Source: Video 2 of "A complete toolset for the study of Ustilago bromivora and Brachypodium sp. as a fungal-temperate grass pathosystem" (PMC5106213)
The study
The authors develop the smut fungus Ustilago bromivora and its grass host Brachypodium as a laboratory model for plant disease. They describe the fungal life cycle, sequence its genome and set up methods to transform both partners. The black teliospores are the diploid resting stage; in smut fungi a germinating spore undergoes meiosis and grows a tube-like promycelium.

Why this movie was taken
It is part of the basic description of the life cycle outside the plant. Spores from infected spikelets were treated with copper sulphate to kill other cells, covered with a thin layer of 1.5% water agar (low nutrients) and kept at 21°C for 15-17 h before filming. A companion movie uses nutrient-rich agar. Single panel, transmitted light, inverted microscope, 40× oil objective; no fluorescent marker is shown. The methods state one picture every 20 min; no clock or scale bar is printed in the frames supplied.

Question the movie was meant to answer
How do a spore and the cells arising from it develop over time when nutrients are scarce?

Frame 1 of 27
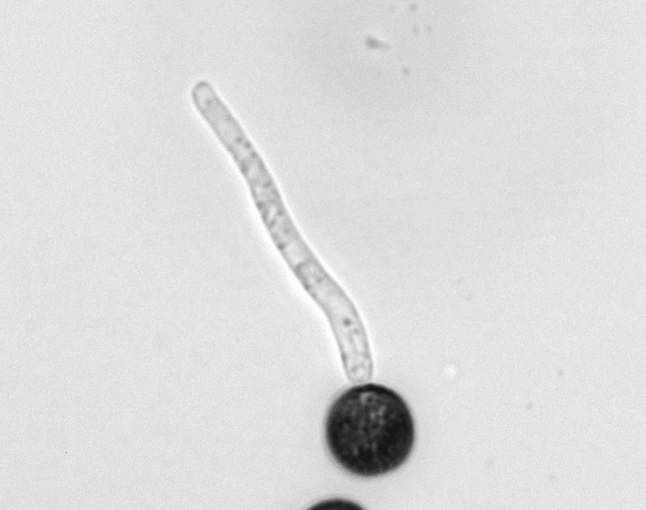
A diploid teliospore of *Ustilago bromivora* has germinated and put out a promycelium, the tube in which, in smut fungi, the meiotic products are distributed. The spore's dark, thick wall, probably melanised, protects it at rest, while the thin-walled tube is translucent enough to show its contents. In related smuts, septa divide the promycelium into haploid cells, which bud off yeast-like sporidia; compatible haploid cells can then fuse into the dikaryotic filament that infects the grass. On water agar there is little to feed on, so growth must draw largely on spore reserves. The movie asks whether the cells spend those on budding, tube extension or mating.

After 15–17 h, the tube is already more than three spore diameters long, unbranched and round-tipped, with no buds. Granular cytoplasm is concentrated in its middle and outer part, with clearer, probably vacuolated, stretches nearer the spore. That fits cytoplasm moving forward as the older part vacuolates, though a single frame cannot show movement. A faint transverse boundary in the basal half may be a first septum or just the edge of a vacuole. Nuclei are not resolved, so the meiotic stage is unknown. A second spore, only partly in view, shows no tube on its visible side.

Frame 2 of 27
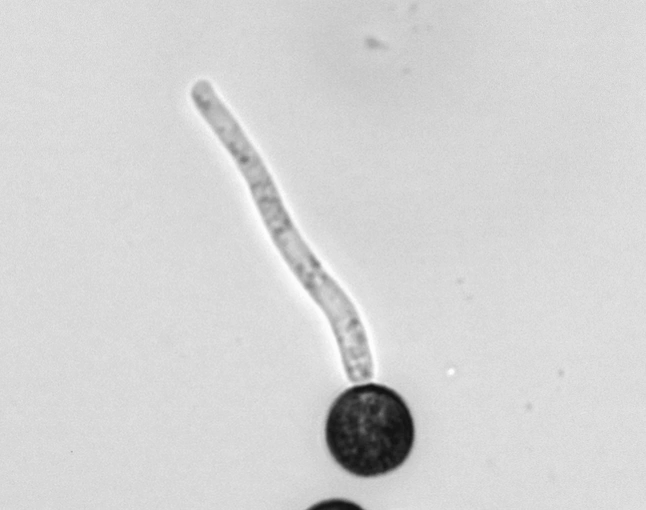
The promycelium has almost stopped elongating while its cytoplasm stays active. At the stated 20 min per picture, the tip is within a fraction of a tube width of its earlier position, and no bud or side branch has appeared. Inside, the granules have rearranged: dark ones now lie close to the tip, where the tube was clearer, and others have regrouped in the middle and next to the spore. These are probably lipid droplets and other organelles carried along the cytoskeleton and pushed around by vacuoles, though a small focus shift also alters which granules are sharp.

The crisp transverse boundary in the basal half is no longer distinct, and a granule cluster lies there instead. This favours a vacuole edge over a completed septum, without excluding a septum now out of focus. The clear stretches persist, so vacuoles probably still occupy much of the tube. A halt in tip growth might precede septation, but no division is visible yet.

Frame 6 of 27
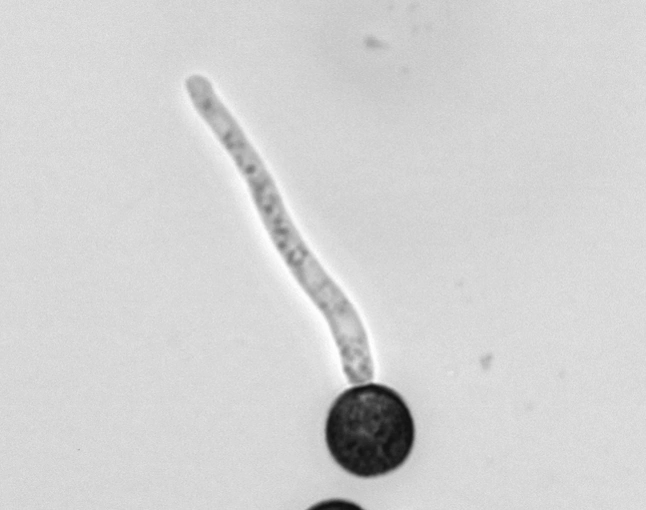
The promycelium is now extending only very slowly while it keeps redistributing its contents. Over about 80 min at the stated interval, the tip advanced roughly a third of a tube width, so growth has not fully stopped. The tip is still smooth, and no bud or branch has formed.

The granular cytoplasm has gathered into a nearly continuous stretch through the middle and outer tube, with a smaller pool beside the spore. Between them lie two clear, probably vacuolated, zones separated by a thin cytoplasmic bridge near the bend. The bridge recurs in about the same place, but its edge blurs and widens, so it looks more like cytoplasm between vacuoles than a finished cross-wall; a septum starting there remains possible. Individual granules keep changing position, so transport probably continues through most of the tube.

Scarce nutrients may be limiting extension, but a pause linked to meiosis or septation would look the same without visible nuclei.

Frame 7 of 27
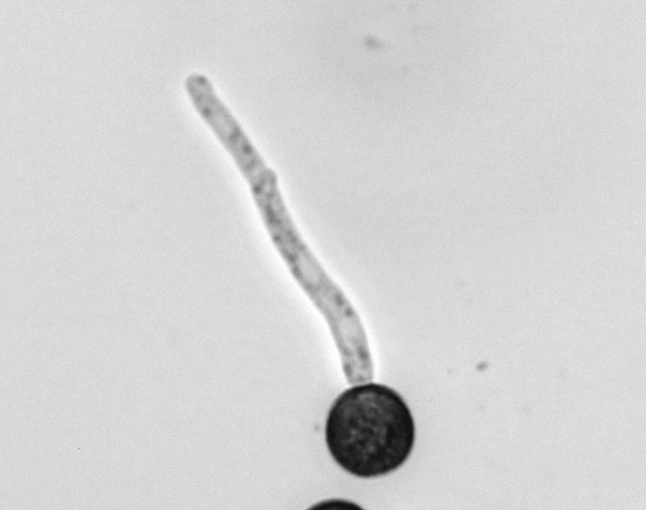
The promycelium has switched its growth from the apex to its flank: a small rounded outgrowth now bulges from the side wall about a third of the way back from the tip, where the wall was smooth one picture (nominally 20 min) earlier. The apex has not measurably advanced. Exocytosis and wall synthesis have therefore probably been redirected to a new cortical site, where the wall is softened and turgor pushes it out.

The outgrowth rises steeply on its tipward side and merges gradually with the tube behind, as expected if it arises at the distal end of a compartment, just below a septum. Smut promycelia often bud beside septa, but no cross-wall is resolved here. Granular cytoplasm lies at its base and could supply it. It is too young to tell a sporidial bud from a branch or mating outgrowth.

The slow tip growth noted earlier now looks less like general starvation arrest, since resources remain for a new growth site. Both vacuole-like clear zones persist nearer the spore.

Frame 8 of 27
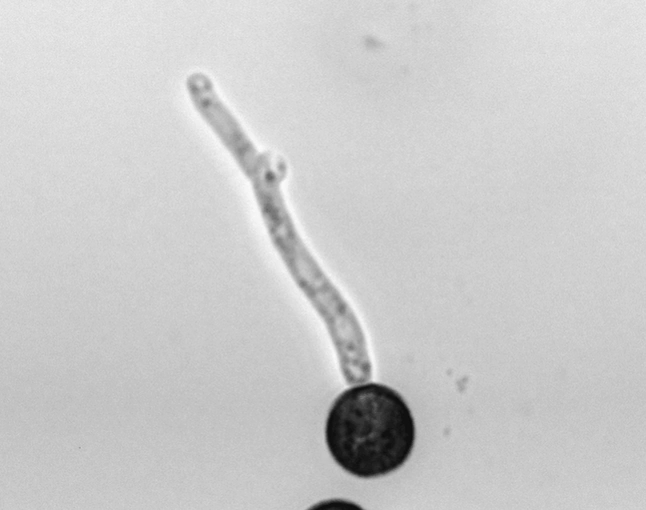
The promycelium is concentrating its growth at the side outgrowth, which within one nominal 20 min interval has gone from a shallow bump to a broad knob standing out by about three-quarters of a tube width. The apex stays essentially still. This local expansion far outpaces the earlier tip growth, which supports redirected polarity; vesicle delivery and wall synthesis are probably now focused here.

The knob is not one simple swelling. A bright cleft divides it into a larger lobe on the spore side and a smaller one on the tipward side, and the cleft runs out to the surrounding medium, so it is more probably a gap between two lobes, or inside a lobe that is already curling, than a vacuole. One dark granule sits below the cleft and another lies in the spore-side lobe, so cell contents are entering. The tube beyond looks clearer than the granular part behind, which fits separate compartments, but no septum is resolved there and focus and illumination have shifted slightly.

Paired lobes side by side would be expected if neighbouring cells were growing towards each other across a septum, as in mating. A sporidial bud should be a single lobe that narrows at its base, and a branch should elongate outward. One frame cannot decide between them.

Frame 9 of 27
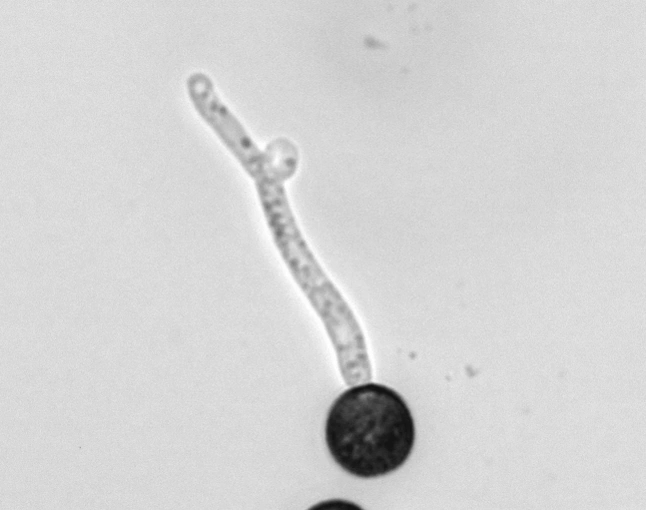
The promycelium has turned its lateral outgrowth into an arch within one nominal 20 min interval, while the apex stayed put. The cleft that opened to the medium is now closed on its outer side, so the outgrowth encloses a narrow gap as bright as the halo outside the cells, and a smooth, unbroken arm spans it. Either the two lobes have grown together at their ends, or the spore-side lobe has curled over onto the tube; both bring the parts on either side of the outgrowth into apparent contact.

This favours mating over a sporidial bud, because some smut promycelial cells fuse directly with one another. Contact in a flat projection is not proof of fusion, however, and no open pore or moving nucleus can be seen. A dark granule lies in the spore-side limb of the arch, so cytoplasm has entered it.

The granules at the tube apex have given way to a round clear zone, and dark granules now lie farther back. Vacuolation at the quiet apex would explain this, although 20 min gaps prevent tracking individual granules. At the outgrowth itself no septum is resolved.

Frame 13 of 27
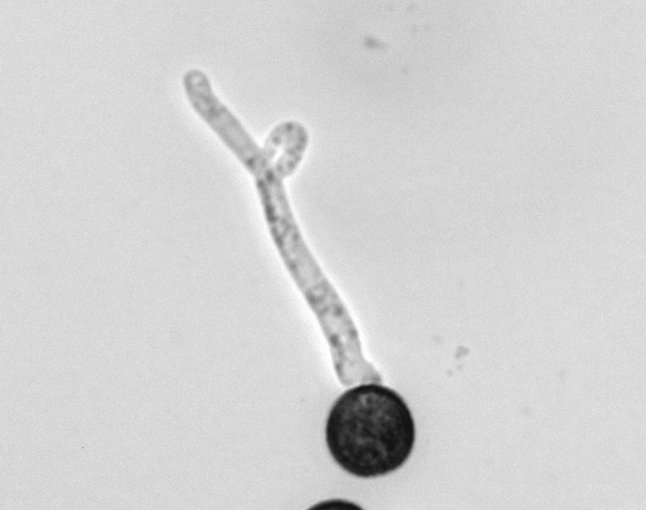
The promycelium is lengthening its arched outgrowth as a closed loop and has started a second growth site. Over a nominal 80 min the loop rose tipward by about four-fifths of a tube width, more than half of it in the first 20 min, while the enclosed gap stayed about the same size. Its limbs have therefore been extended after they met, and dark granules now line them, so the loop has received cytoplasm.

A loop that stays attached at both ends favours mating over a detaching sporidium. In other smuts, such loops join compatible neighbouring promycelial cells across a septum. Here the two ends lie against adjoining stretches of tube, but fusion is not resolved.

Beside the spore, a bulge has just appeared on the flank, on the same side as the loop, clear next to the tube and darker against the spore, so the basal part probably has its own polarity site. The boundary near mid-tube keeps returning at one place while granules shuffle around it, strengthening the case for a septum. The apex has advanced by only about a quarter of a tube width, and its large clear zone has gone, so that vacuolation was transient.

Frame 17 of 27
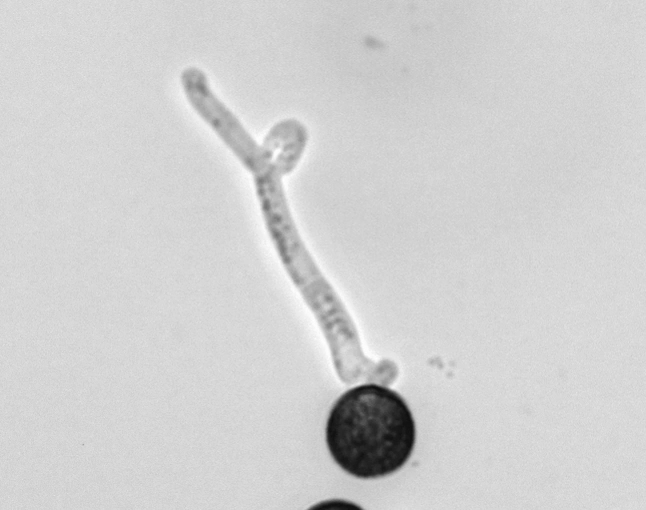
The promycelium has moved its visible growth to its basal part, while the loop has nearly stopped enlarging. Over a nominal 80 min, the bulge beside the spore changed little at first, then pushed out into a rounded, slightly necked knob about a tube width across. It has filled with denser contents, so cytoplasm probably followed the initial swelling. The knob could become a bud, a branch or a mating outgrowth; a rounded shape alone does not tell these apart.

The loop moved outward by only about a tenth of a tube width and remains attached at both ends. Its gap looks narrower and its granules less distinct in this picture than in the one before, too brief a change to read as the limbs closing in. Growth that slows once two cells have met would fit mating, but no open pore or new filament shows fusion.

The mid-tube boundary is clear at its usual place, with granule-packed cytoplasm on its spore side and clearer contents beyond, so a septum is now likely. Granules also stop abruptly near the loop's base, suggesting another. Separate compartments would explain independent growth sites.

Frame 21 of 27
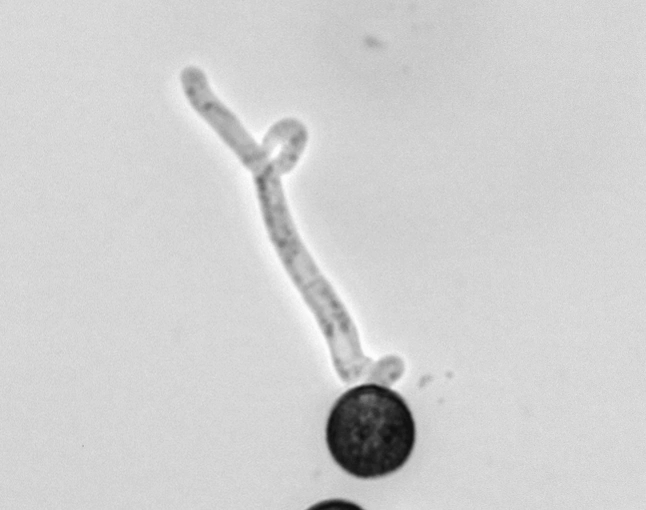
The promycelium now grows visibly only at its base, and slowly. Over a nominal 80 min the knob beside the spore lengthened by roughly a third of a tube width, becoming a short, round-tipped finger. It carries granules and has a broad base, so directional extension now fits a branch or an early mating outgrowth better than a sporidium about to detach. It points away from the tube and has met no partner.

The loop has kept its outline and both attachments, as expected if growth stops once neighbouring cells have joined, though exhausted reserves could also stop it. Granules are distinct in its outer limb and the enclosed gap is as open as before, so the limbs are not collapsing or pressing together. Fusion remains unproven.

At mid-tube, a thin line crosses the tube where the boundary kept returning, while granules rearrange on both sides. This strengthens the case for a septum. Continued organelle movement shows that the promycelial cells remain active despite little net growth.

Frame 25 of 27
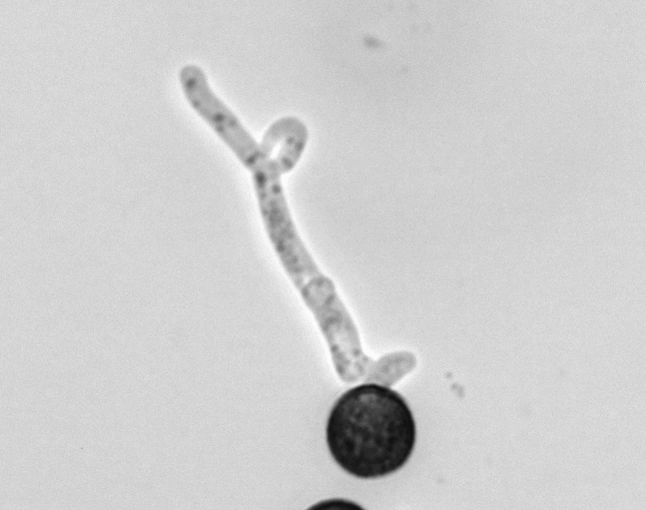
The promycelium's basal part is becoming a clearly separate cell, and growth there is picking up. At mid-tube, where a thin line crossed before, the spore-side contents now end in a sharply outlined dome, with a small bright clear spot just beyond it. The flank just behind the dome has developed a rounded shoulder on the same side as the loop. This makes a completed septum very likely. Higher turgor on the spore side could push the cross-wall outward, or the cells may be starting to round off and separate. The shoulder could also be a third growth site at the distal end of a compartment, where the spore-side part of the loop appeared to arise.

The finger beside the spore hardly changed in the first 20 min, then lengthened faster, by about 0.6 tube width in total. It still has no narrow neck and its contents have become smoother, so a branch or mating outgrowth remains likelier than a detaching sporidium. The loop and apex have hardly grown, but their granules still rearrange, so these compartments probably remain alive. Fusion is still unproven.

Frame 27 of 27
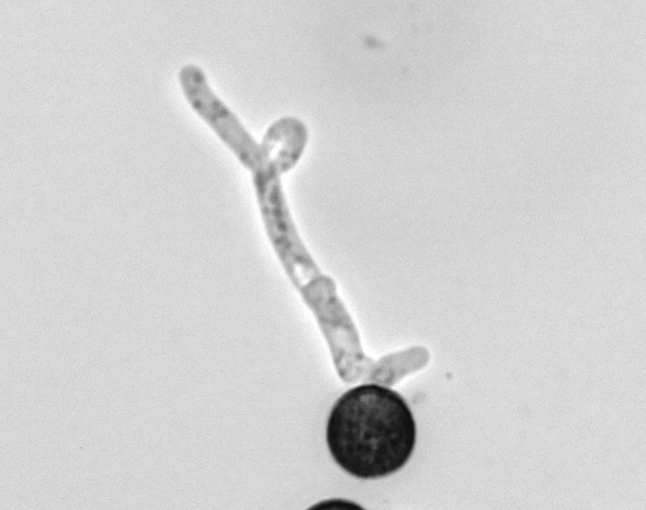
The promycelium's basal part is extending faster than before. The finger beside the spore lengthened by about 0.6 tube width over a nominal 40 min, as much as in the preceding 80 min, keeping its broad base. Its outer end is smooth while granules and a small ring-like body, probably a vacuole, sit at its base, as expected if cytoplasm gathers at the growing tip and vacuoles follow. This further favours a branch or mating outgrowth over a sporidium, though it has met no partner.

At mid-tube the domed boundary persists and the shoulder is still bulging slowly, at about its earlier pace, so turgor or rounding at a septum and a slow third growth site both remain possible. A bright clear zone has expanded just beyond the dome. It may be a vacuole, or space left as the outer cell's cytoplasm draws back from the septum; either way the two cells' contents are distinct.

The apex and loop have hardly extended, and fusion remains unresolved. Across nearly nine nominal hours, this promycelium spent its limited reserves on localised outgrowths, one forming a loop attached to the tube at both ends, and released no visible sporidia. One germling cannot show that scarcity caused this choice.

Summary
A smut teliospore puts out a promycelium, which in related species divides into haploid cells that can bud, branch or mate. Here the promycelium was already formed at the start (15–17 h after plating). At the nominal 20 min per picture, its apex advanced by only about one tube width over the movie, while its granules and vacuoles kept rearranging, so it stayed active. By 2 h it had opened a new growth site on its outer flank. At 2 h 20 min this looked like two lobes beside an open cleft, and by 2 h 40 min the cleft was bridged, leaving an arch around a narrow gap. The loop then lengthened, most rapidly in the next 20 min, and had nearly stopped by 4 h. A second site beside the spore appeared by 4 h and grew into a blunt finger that was extending ever faster up to 8 h 40 min. A mid-tube boundary that kept returning at one place became a likely septum and was domed by 8 h. Separate cells with their own polarity sites would explain this. Nuclei were never resolved.

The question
The movie answers the question partly. With few nutrients, this germling made localised outgrowths and likely septa, with little apical growth (frames 1 and 27), and no detached sporidia were seen. The first outgrowth began in frame 7, was cleft in frame 8 and formed a closed loop by frame 9, which fits mating between neighbouring promycelial cells. The basal finger lengthened between frames 21 and 27. In the companion movie on nutrient-rich agar, a promycelium divided into clearly walled cells and budded elongated cells from its tip and beside a septum, without such a loop. The contrast fits an effect of nutrients, but the low-nutrient movie follows one germling from one starting stage, so it cannot show that scarcity caused this behaviour. Neither meiosis nor fusion is shown, and no dikaryotic filament can be identified.

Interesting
The loop seems to arise from two lobes that meet within about 20 min and then keeps both attachments (frames 8–27). It could join sister cells of opposite mating type directly, without sporidia, or be one lobe curled onto the tube. I am moderately confident of contact, but not of fusion, and the septum between the lobes is inferred. Faster imaging, nuclear and wall stains, a cytoplasmic GFP and mating-type mutants would test this.

The mid-tube boundary became domed beside a slowly growing flank shoulder, next to a clear zone in the outer cell (frames 23–27). The two cells may differ in turgor, be starting to separate, or be starting another outgrowth. A septum is very likely, but the cause is a guess. Calcofluor staining, plasmolysis or laser puncture of one cell could separate these ideas.

The finger sped up beside the spore while the loop and apex were nearly still (frames 21–27). It may be a branch or an unpaired mating outgrowth, and it might even emerge from the spore pore. Its growth is certain, its origin and fate are not. Confocal stacks, longer filming and a compatible partner placed nearby would help.

